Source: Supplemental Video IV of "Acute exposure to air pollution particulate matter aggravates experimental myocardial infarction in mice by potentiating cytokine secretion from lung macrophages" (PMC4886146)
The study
The authors put Residual Oil Fly Ash (ROFA), a surrogate for air pollution particulate matter, into the noses of C57BL/6J mice and study inflammation and experimental myocardial infarction. In some mice, alveolar macrophages are first depleted with intranasal clodronate liposomes; PBS-loaded liposomes are the control.

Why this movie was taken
It is one of three movies (IV to VI) from the macrophage depletion experiment. A loop of ileum of an anaesthetised mouse is exteriorized and a mesenteric venule is filmed by intravital microscopy. Leukocytes are labelled by rhodamine injected behind the eye and appear bright in this single grey channel. In the methods, imaging is done three hours after ROFA exposure. Rolling cells are those moving slower than erythrocytes; adherent cells stay still for at least 30 s. The file has no caption or label, so which treatment group it shows is unsure; as the first of the three it may be the control without ROFA. Frame interval and scale are not given.

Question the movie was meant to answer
How do leukocytes behave in the venule in this treatment group, and how many roll or adhere, for comparison with the other groups?

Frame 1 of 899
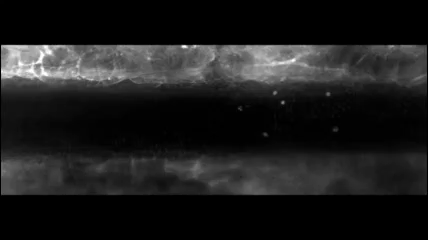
This mesenteric venule drains blood from the gut and is a site where leukocytes leave the circulation. Its lumen is the dark band, filled with unlabelled, light-absorbing blood, and it is bordered by mesenteric tissue that also gives signal. In venules generally, endothelial P- and E-selectin catch passing leukocytes with short-lived bonds, so the cells roll. Chemokines on the endothelium can then activate leukocyte integrins, which bind ICAM-1 and stop the cell. The experiment asks whether particles in the lung, sensed by alveolar macrophages, send inflammatory signals through the blood that push this distant endothelium toward recruitment. This animal's treatment is uncertain; it may be the control without ROFA.

Recruitment looks sparse at this moment. About six labelled leukocytes lie over the lumen, all in one half of the visible segment, and the walls carry no continuous lining of cells. The cells are compact and round rather than streaked, which suggests they are moving slowly and are probably touching the endothelium, including the vessel wall facing the viewer or the one behind. One has a patchy, segmented signal, perhaps a lobed nucleus excluding dye, though compression could produce the same look. A single frame cannot separate rolling from adhesion; that needs movement, and 30 s of stillness for adhesion.

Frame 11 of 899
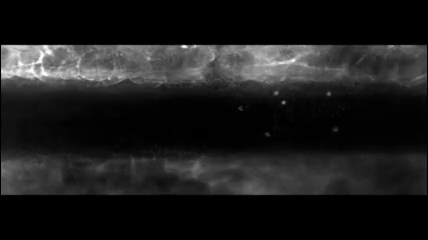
Two of the six leukocytes are creeping along the endothelium, while the others hold almost still. The cell nearest the lower wall has advanced by roughly half its own diameter, and the one nearest the upper wall in the paired group by somewhat less. Both move along the vessel in the same direction, while the surrounding tissue stays in place, so the cells themselves are moving. That shared direction is probably downstream, and the tiny steps fit slow rolling, in which selectin bonds break at the rear as new ones form at the front. Integrins may be adding drag, but crawling is also possible over so short a track.

The remaining cells shift little or not at all, which supports the earlier reading that they are held at the vessel wall, since free cells would be swept away. They cannot yet be counted as adherent, because the frame interval is unknown and 30 s has not been shown. No new cell has visibly been captured, so recruitment remains sparse.

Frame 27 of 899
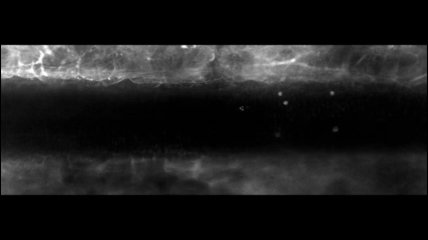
Slow rolling is the main behaviour here, and the leukocytes differ widely in how firmly the endothelium holds them. The cell nearest the lower wall travels about two of its own diameters, somewhat faster toward the end. Both upper-wall cells advance by somewhat under one diameter and the other member of the pair by less, all in the same direction. I had put some of these cells among those holding still, so that group is now smaller: the larger cell farther along the vessel stays in place and the patchy one barely moves.

Cells in the same flow moving at such different speeds points to differences in bonding, probably few selectin bonds on the fastest cell and engaged integrins on the fixed one. The fastest cell also dims as it speeds up, while its neighbours do not. Its peak falls by about half but its total signal by only about a fifth, so the loss is mostly smearing by its own motion rather than bleaching or a clear move out of focus. It is probably loosening from the wall. No new cell is captured, and 30 s of stillness remains unproven.

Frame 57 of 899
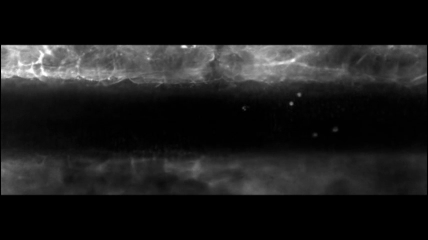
Rolling proceeds in slips and catches here, and one leukocyte is lost from the vessel wall. Early in the interval the cell nearest the lower wall smears, jumps about six of its diameters downstream, then slows and sharpens. Its bonds probably failed almost together and new ones held it again. Just after, the leading member of the pair slips two to three diameters, passes its neighbour, then resumes slow rolling. In the same period the farthest upper-wall cell vanishes, most likely detaching into the blood stream.

The trailing pair member advances only about one diameter and the patchy cell about half of one, while the larger cell stays fixed, so the slips depend on how each cell is bound. Their near coincidence could reflect a brief rise in shear, but may be chance. With no new capture visible, about five cells remain. That indicates reversible, mostly selectin-type contact, with only the larger cell a clear candidate for firm adhesion.

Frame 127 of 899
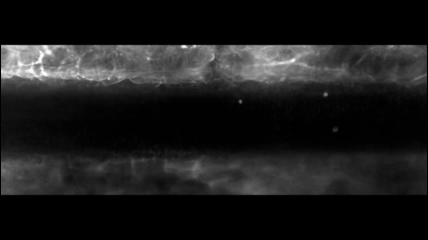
Leukocytes are now leaving the endothelium faster than they are captured, so the number held falls from five to three. Early on, the trailing pair member and the cell nearest the lower wall advance about one diameter, fade together and vanish together, probably as their last selectin bonds break. They lie in different parts of the lumen, so a brief rise in shear could explain the shared timing, though it may be chance. At the same moment another leukocyte streaks along the upper wall through the whole visible segment, tens of times faster than the rollers, without being held. The patchy cell creeps about one diameter and is lost late, so its slow movement was not firm adhesion.

The first visible capture comes shortly before that loss. A faint streak runs along the lumen upstream, and next a compact leukocyte with a short tail sits on the same line, just upstream of the patchy cell; it then moves only slightly. It was therefore probably tethered from the blood stream, so this endothelium can catch cells, presumably through P-selectin.

The leading pair member rolls about six diameters, fastest and slightly smeared midway, without detaching. Only the larger cell has stayed fixed throughout, making it the best adhesion candidate, although 30 s is still unproven.

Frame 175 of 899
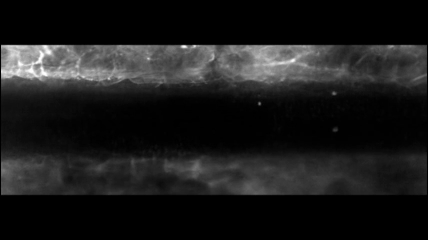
Three leukocytes remain on the endothelium, two rolling and one held fast, with no loss and no lasting capture. The upstream cell rolls about four diameters, slowly at first and then faster. The cell nearest the upper wall creeps about two diameters, with most of that advance late, when it also dims slightly. The recently captured leukocyte is one of these two, so its capture has led to rolling, not arrest.

Selectin bonds are probably breaking and re-forming throughout, and the late speeding could mean fewer bonds or more shear. A faint streak along the mid-lumen midway through moves more than fifteen diameters downstream while the rollers advance about one or less. It is probably a leukocyte in the blood stream that the endothelium does not catch.

The larger cell still does not move while the others roll in the same stream. That strengthens the case for integrin-mediated arrest, probably on ICAM-1, though 30 s remains unproven. The heavy loss seen before has paused, and contact stays sparse.

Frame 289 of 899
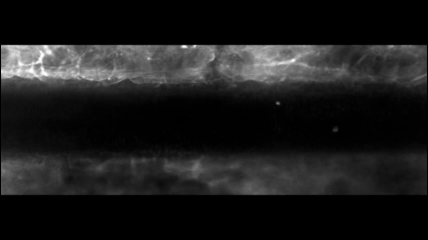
The endothelium now holds only two leukocytes, because the upper-wall cell disappears early in the interval. It had already sped up and dimmed, so its last selectin bonds probably failed and flow carried it off, though it could also have rolled quickly out of focus.

The upstream cell keeps rolling without a lasting stop. It covers four to five diameters, but over a much longer stretch than its previous four, so it has slowed to less than half its earlier pace, with its slowest phase early on. Its signal shows two bright spots whose orientation changes as it advances, which fits a cell turning over on the wall, perhaps with a lobed nucleus. More bonds or lower shear could explain the slowing.

The larger cell has not moved since the start; it would meet the 30 s criterion if frames are at least about 0.1 s apart. A spot appears briefly at the upper wall far upstream, possibly a failed tether, but no lasting capture follows.

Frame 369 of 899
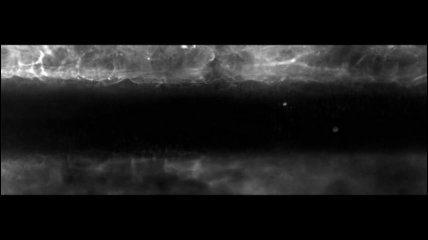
The endothelium neither gains nor loses a leukocyte here, and the remaining roller slows further. It advances a little under two diameters in small, fairly even steps, at somewhat more than half its pace over the previous stretch, with no slip and no full stop. Several selectin bonds probably share the load, perhaps with partly activated integrins adding drag. Lower shear could also slow it, and there is no second roller for comparison.

Its two bright spots close into one compact spot early on, then separate again along the flow direction. A cell rolling without slipping would make roughly half a turn over this distance, so the change fits tumbling on the wall better than sliding. Crawling with nuclear reshaping is less likely but not excluded.

The larger cell still holds its place, so firm adhesion remains limited to this one candidate. With no new capture visible, the endothelium appears only weakly activated.

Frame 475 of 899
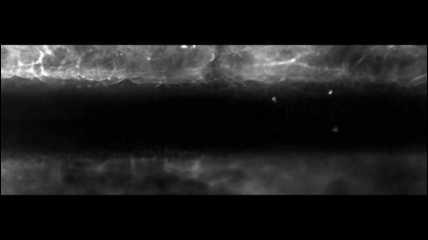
The endothelium trades its one long-lived roller for two new ones, so the number of leukocytes held rises from two to three. The old roller advances about two diameters, somewhat faster than before, then dims and vanishes. The even load-sharing I inferred therefore did not last; its bonds probably failed, although loss of focus could look similar.

Two bright leukocytes then appear together near the upper wall. Faint streaks sweep down the lumen just beforehand, and each cell first appears with a faint tail upstream, so both were probably caught out of the fast stream rather than one being the old roller re-tethered. Arriving close together along the same side, they may have travelled as a group; a short fall in shear is also possible. The upstream cell moves about one and a half diameters and the other about one, both downstream, so they roll rather than arrest. A dim, smeared cell lies near the lower wall from before they arrive and is gone soon after, and a small one creeps briefly along the upper wall upstream.

The larger cell remains fixed, and 30 s would now need only about 0.06 s per frame.

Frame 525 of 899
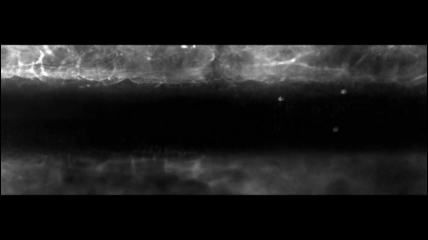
Both new rollers stay in contact with the endothelium and keep rolling, so their capture has led to neither arrest nor release so far. The upstream cell creeps a little over one diameter in small steps. The one nearer the upper wall covers nearly three; it hardly moves at first, then advances faster, and it ends dimmer and softer. Its bonds are probably thinning out, as in earlier rollers that dimmed before they vanished, although loss of focus could contribute. With its neighbour still slow, a general rise in shear is less likely than a difference in bonding between the cells.

Both cells change orientation as they advance: the two-lobed signal of the faster one swings round, and the notch of the slower one turns downstream. The turning sense fits cells held on the upper wall's side while flow pushes their free side forward, which supports rolling over sliding.

The larger cell remains fixed, still the only adhesion candidate, and no lasting new capture appears.

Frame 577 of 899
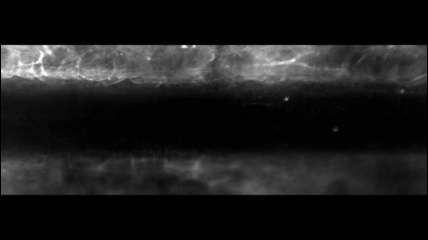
The leukocyte nearest the upper wall changes from creeping to a sudden long slip, while the endothelium still holds three cells. For most of the interval it advances a little over one diameter, its notched, two-lobed signal swinging to a crescent as it turns. Near the end a fast leukocyte streaks along the upper wall and reaches it, and small bright specks surround it. Next, a compact but dimmer cell lies about twelve diameters farther along the same wall. This is most likely the same cell, perhaps knocked loose by the passing one and caught again downstream. The held cell could instead have been carried off and the passing one captured.

The upstream cell keeps rolling at a steady pace, only a little over one diameter, with no jump. A vessel-wide rise in shear is therefore unlikely, and the slip probably depended on that cell's own few bonds or the collision. Just upstream of this roller a short chain of faint specks hangs almost in place, then is drawn out along the flow at the end. It is too slow for free cells; it may be platelets or cell fragments on a strand held by the endothelium.

The larger cell still does not move, and no clear new arrest appears.

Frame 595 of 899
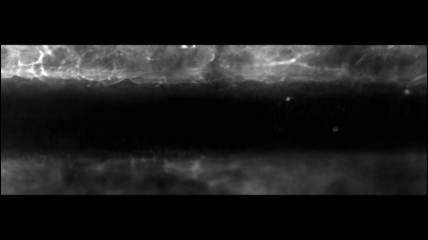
The leukocyte that slipped is back in slow rolling along the upper wall, so the endothelium has held it again after its bonds gave way. It brightens early as it settles, then advances about one diameter in total, each shift a little longer than the last, and ends dimmer. Its elongated signal swings from oblique toward upright and then rounds, consistent with turning over on the wall. The recovered brightness fits one cell slipping and being caught again, but does not exclude a new arrival. The late speeding and dimming may mean that its bonds are thinning again, or that its turn has changed how it faces the focal plane.

The upstream cell creeps less than half a diameter, so drag still differs between the two rollers. The larger cell stays fixed, and no new capture appears. Nearly identical successive images suggest repeated frames, so the small steps I described earlier should not be read as individual bond events.

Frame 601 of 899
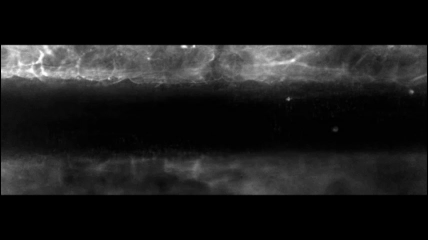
The leukocyte near the upper wall is still rolling on the endothelium, so the bonds that caught it after its slip still hold. It advances a little under one diameter downstream, staying at about the same distance from the wall. This shift shows up in a single step after several nearly identical images, so it more likely reflects repeated frames than a stop followed by a bond rupture.

The cell also looks brighter and more compact, but the tissue texture sharpens at the same moment. This is probably an image refresh, so my earlier readings of brightening and dimming as settling or thinning bonds are weaker than I made them.

The upstream cell moves only a small fraction of a diameter, so the two rollers still differ in drag, probably in bond number or integrin engagement. The larger cell remains fixed, and no leukocyte is captured or lost.

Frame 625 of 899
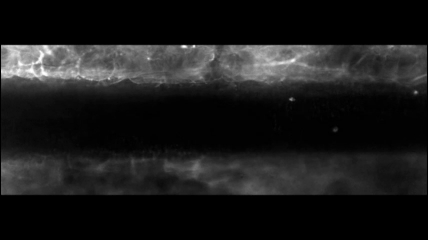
Both rollers stay on the endothelium and move downstream, about one diameter for the cell near the upper wall and a little over half of one for the upstream cell. The difference in drag I described between them is therefore smaller here than before, so bond number on each probably fluctuates as selectin bonds turn over. Both creep at first and make their largest advance at the end, at the same time. A brief shared rise in shear could do this, since the surrounding tissue does not shift, but the advances are only about a third of a diameter and the timing could be chance.

The upstream cell changes from a compact spot to one drawn out along the flow, and the upper-wall cell's bright part shifts around it, consistent with turning on the wall. The latter is nearing the end of the visible segment, so if it disappears, that need not mean detachment.

The larger cell stays fixed, still the only adhesion candidate, and no new capture is visible.

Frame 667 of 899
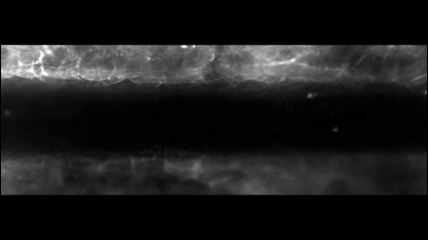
The endothelium keeps passing rollers along: one leukocyte leaves the visible segment while another appears at its upstream end. The cell near the upper wall rolls about two more diameters and is now cut off by the downstream edge of the view, so this is exit while still rolling, not detachment. A faint, blurred leukocyte comes into view late at the upstream end, over mid-lumen, and advances about half a diameter. Such slow movement means it is probably rolling on the near or far wall, out of focus, rather than flowing freely.

The former upstream cell covers between four and five diameters, creeping at first, then speeding up about threefold and drifting slightly toward the upper wall. Its signal stretches, rounds, then splits into a bright part and a fainter part downstream, which fits a lobed cell turning over as fewer selectin bonds hold it, though frame blending could contribute. It speeds up without detaching.

The larger cell stays fixed, still the only adhesion candidate.

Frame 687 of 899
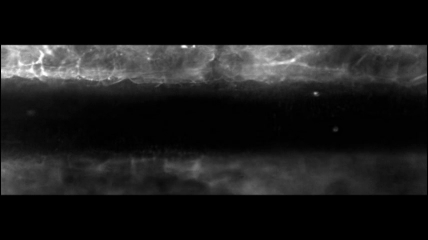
The newcomer at the upstream end is now clearly rolling, and it moves much faster than the leukocyte already on the endothelium downstream. It advances four to five of its diameters, with its largest step midway, while the roller near the upper wall covers a little over one. The newcomer is still far too slow for free mid-stream flow, and it stays blurred throughout, so it probably rolls on the near or far wall, outside the focal plane. Few selectin bonds would explain its pace, with local differences in shear or selectin density as alternatives.

The roller near the upper wall has slowed after its earlier speeding, so its hold has recovered rather than failed. Its bright and faint parts merge into one compact spot, consistent with continued turning, although blending of frames could contribute. The cell at the downstream edge completes its exit.

The larger cell remains fixed; 30 s would now require about 0.044 s per frame. Recruitment stays sparse, with two rollers and one adhesion candidate.

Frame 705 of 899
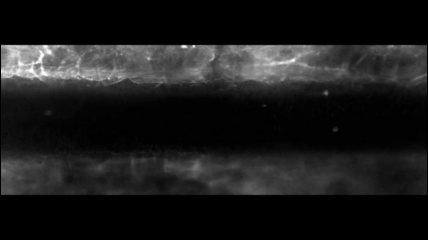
The endothelium appears to catch another leukocyte while both existing rollers keep moving. A small, faint cell appears at the end of the interval, upstream of the upper-wall roller and farther into the lumen. It is probably a fresh selectin tether, but so brief a sighting cannot separate capture from a cell passing through, and its small size leaves a platelet possible.

The upper-wall roller creeps, makes its largest advance midway, and covers a little over two diameters. Its signal draws out along the flow and then compacts, as expected if it turns over or briefly stretches against its rear bonds, although frame blending could also elongate it. The upstream roller covers about four diameters and stays blurred, so the gap in pace has narrowed and bonding on each cell probably fluctuates.

A thin streak passes downstream along the lower wall, leaving no cell behind; it is probably a leukocyte flowing freely near the wall without being tethered. The larger cell remains fixed, still the only adhesion candidate.

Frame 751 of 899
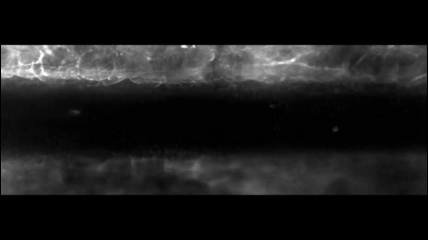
The faint small cell was a real capture: the endothelium still holds it, and it rolls slowly, nearly two of its diameters. Another dim leukocyte appears near the upper wall, creeps about one and a half diameters, fades and is gone, so its tether was short-lived. The bright upper-wall roller creeps nearly two diameters, then vanishes abruptly well short of the downstream edge, so it probably detached.

The upstream roller covers about six diameters. It sharpens early, so it is not always out of focus as I had suggested, then slows, and finally slips about two diameters with a smeared signal. This slip coincides with the bright roller's loss and the small cell's largest advance. A brief rise in shear, breaking selectin bonds on several cells, could explain all three, though chance is not excluded.

The larger cell still holds through this, consistent with integrin-mediated arrest; 30 s would need about 0.04 s per frame. Three cells remain, two rolling.

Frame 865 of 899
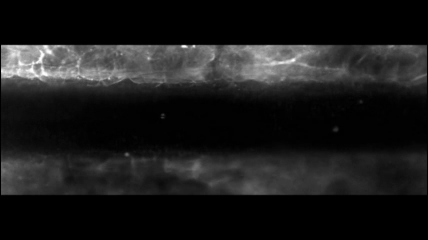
The endothelium catches one more leukocyte and loses none of those it held, so four cells are now in contact and three of them roll. A streak runs along the lower wall and slows, and late in the interval a compact, sharp leukocyte sits on that line. It was therefore probably tethered out of the blood stream. It has since advanced more than one diameter, so its capture has led to slow rolling so far. A much smaller spot also creeps along the lower wall farther downstream and is gone, perhaps a platelet.

The upstream roller covers nearly twenty diameters. It slows steadily as its smear tightens into two spots, then speeds up severalfold in a series of slips without detaching. The spots stay stacked across the flow, as lobes along the turning axis would on a cell rolling on the near or far wall.

The small upper-wall cell slips about eight diameters while that roller is slowing, so its own few bonds probably failed and re-formed, although replacement by another cell is possible. Both slip together once more near the end, when a shared rise in shear could contribute.

The larger cell remains fixed; 30 s now needs about 0.035 s per frame, close to ordinary video rate.

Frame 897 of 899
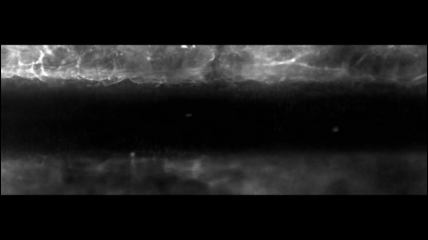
The endothelium loses one roller and keeps three leukocytes, two rolling and one fixed. The small upper-wall cell vanishes early, well short of the downstream edge, so its few selectin bonds probably failed, though it was faint enough to fade from view. The mid-lumen roller covers about six diameters, and its largest step coincides with that loss, which a brief rise in shear could explain, or chance. Meanwhile another leukocyte streaks along the upper wall without being caught. The roller's stacked spots merge into one dim streak along the flow, which weakens my reading of them as lobes on a fixed turning axis. The lower-wall newcomer creeps about one diameter, so it has not arrested.

The larger cell has held throughout, about 30 s if frames were recorded at video rate. Overall, contact is sparse, reversible rolling with one probable adherent cell. This fits a weakly activated endothelium and perhaps a control animal, but cannot identify the treatment without the other groups.

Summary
In venules generally, endothelial selectins slow passing leukocytes into rolling, and activated integrins can then arrest them on ICAM-1. This mesenteric venule showed mostly the first, reversible step. About six labelled leukocytes were in contact at frame 1. Most crept downstream at unequal speeds, and one slipped about six diameters by frame 57 before being held again. Losses outpaced captures, leaving three cells by frame 127 and two by frame 289. The surviving long-lived roller then slowed, sped up slightly and vanished before frame 475, by which time two new rollers had been caught. One of these probably slipped about twelve diameters by frame 577, just after a fast cell reached it, was caught again, and rolled out of view around frame 667. Further captures were few: an upstream roller around 667, a small cell around 705 and a lower-wall cell by 865. Three cells remained at frame 897. Other leukocytes streaked past tens of times faster than the rollers (by frames 127, 175, 577, 705 and 897), most without being held; streaks preceded at least three captures. One larger cell never visibly moved. Times are frame numbers because the interval is unknown. Each image is held for about six frames, so faster events are not resolved.

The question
The movie answers this partly. Leukocytes mainly rolled slowly and intermittently, usually with one to three rollers visible after the early losses (frames 175, 577, 667, 897). About a dozen distinct cells made contact, plus a few brief or very small ones; the count is approximate because some losses and reappearances may be the same cell. One cell is a probable adherent cell: from frame 1 to 897 it shifted by only about a tenth of its diameter. It meets the 30 s criterion only if frames were at least about 0.033 s apart. No roller was seen to arrest lastingly. The two other movies of this set, also unlabelled, differ strongly: movie V shows about 25 bright cells at a time, most rolling, and movie VI shows no clear roller in a lumen that is harder to see. Movie IV is thus near the low end, which fits a weakly activated endothelium and perhaps a control. Treatment cannot be identified from this, and one venule per movie, without interval or scale, gives no group comparison. Some rolling may come from the surgery, because exteriorizing mouse cremaster muscle by itself induces P-selectin-dependent rolling (PMC3102115).

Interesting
1. Rollers slipped and were caught again while neighbours kept creeping, notably by frame 577. This could reflect uneven bond number, patchy selectin or, at 577, a collision with a passing cell. I am moderately sure of the slips, less of the cause. High-speed imaging with P-selectin staining or blockade, plus flow measurement, could separate bonding, shear and collision.

2. Many rollers followed a similar band on the upper-wall side (frames 1, 175, 577, 667), and several fast cells also passed there. Uneven inflow from an upstream branch or a selectin-rich strip could produce this; focal depth could too. Confidence is low. Mapping tracks in three dimensions against endothelial selectin would test it.

3. The larger cell stayed fixed while others rolled in the same vessel. It could be a locally activated leukocyte arrested by integrins, or a cell outside the lumen, such as one in the wall. I am confident it stayed still, unsure why. Endothelial labelling would place it, lineage markers would identify it, and antibodies against β2 integrin or ICAM-1 would test the arrest.

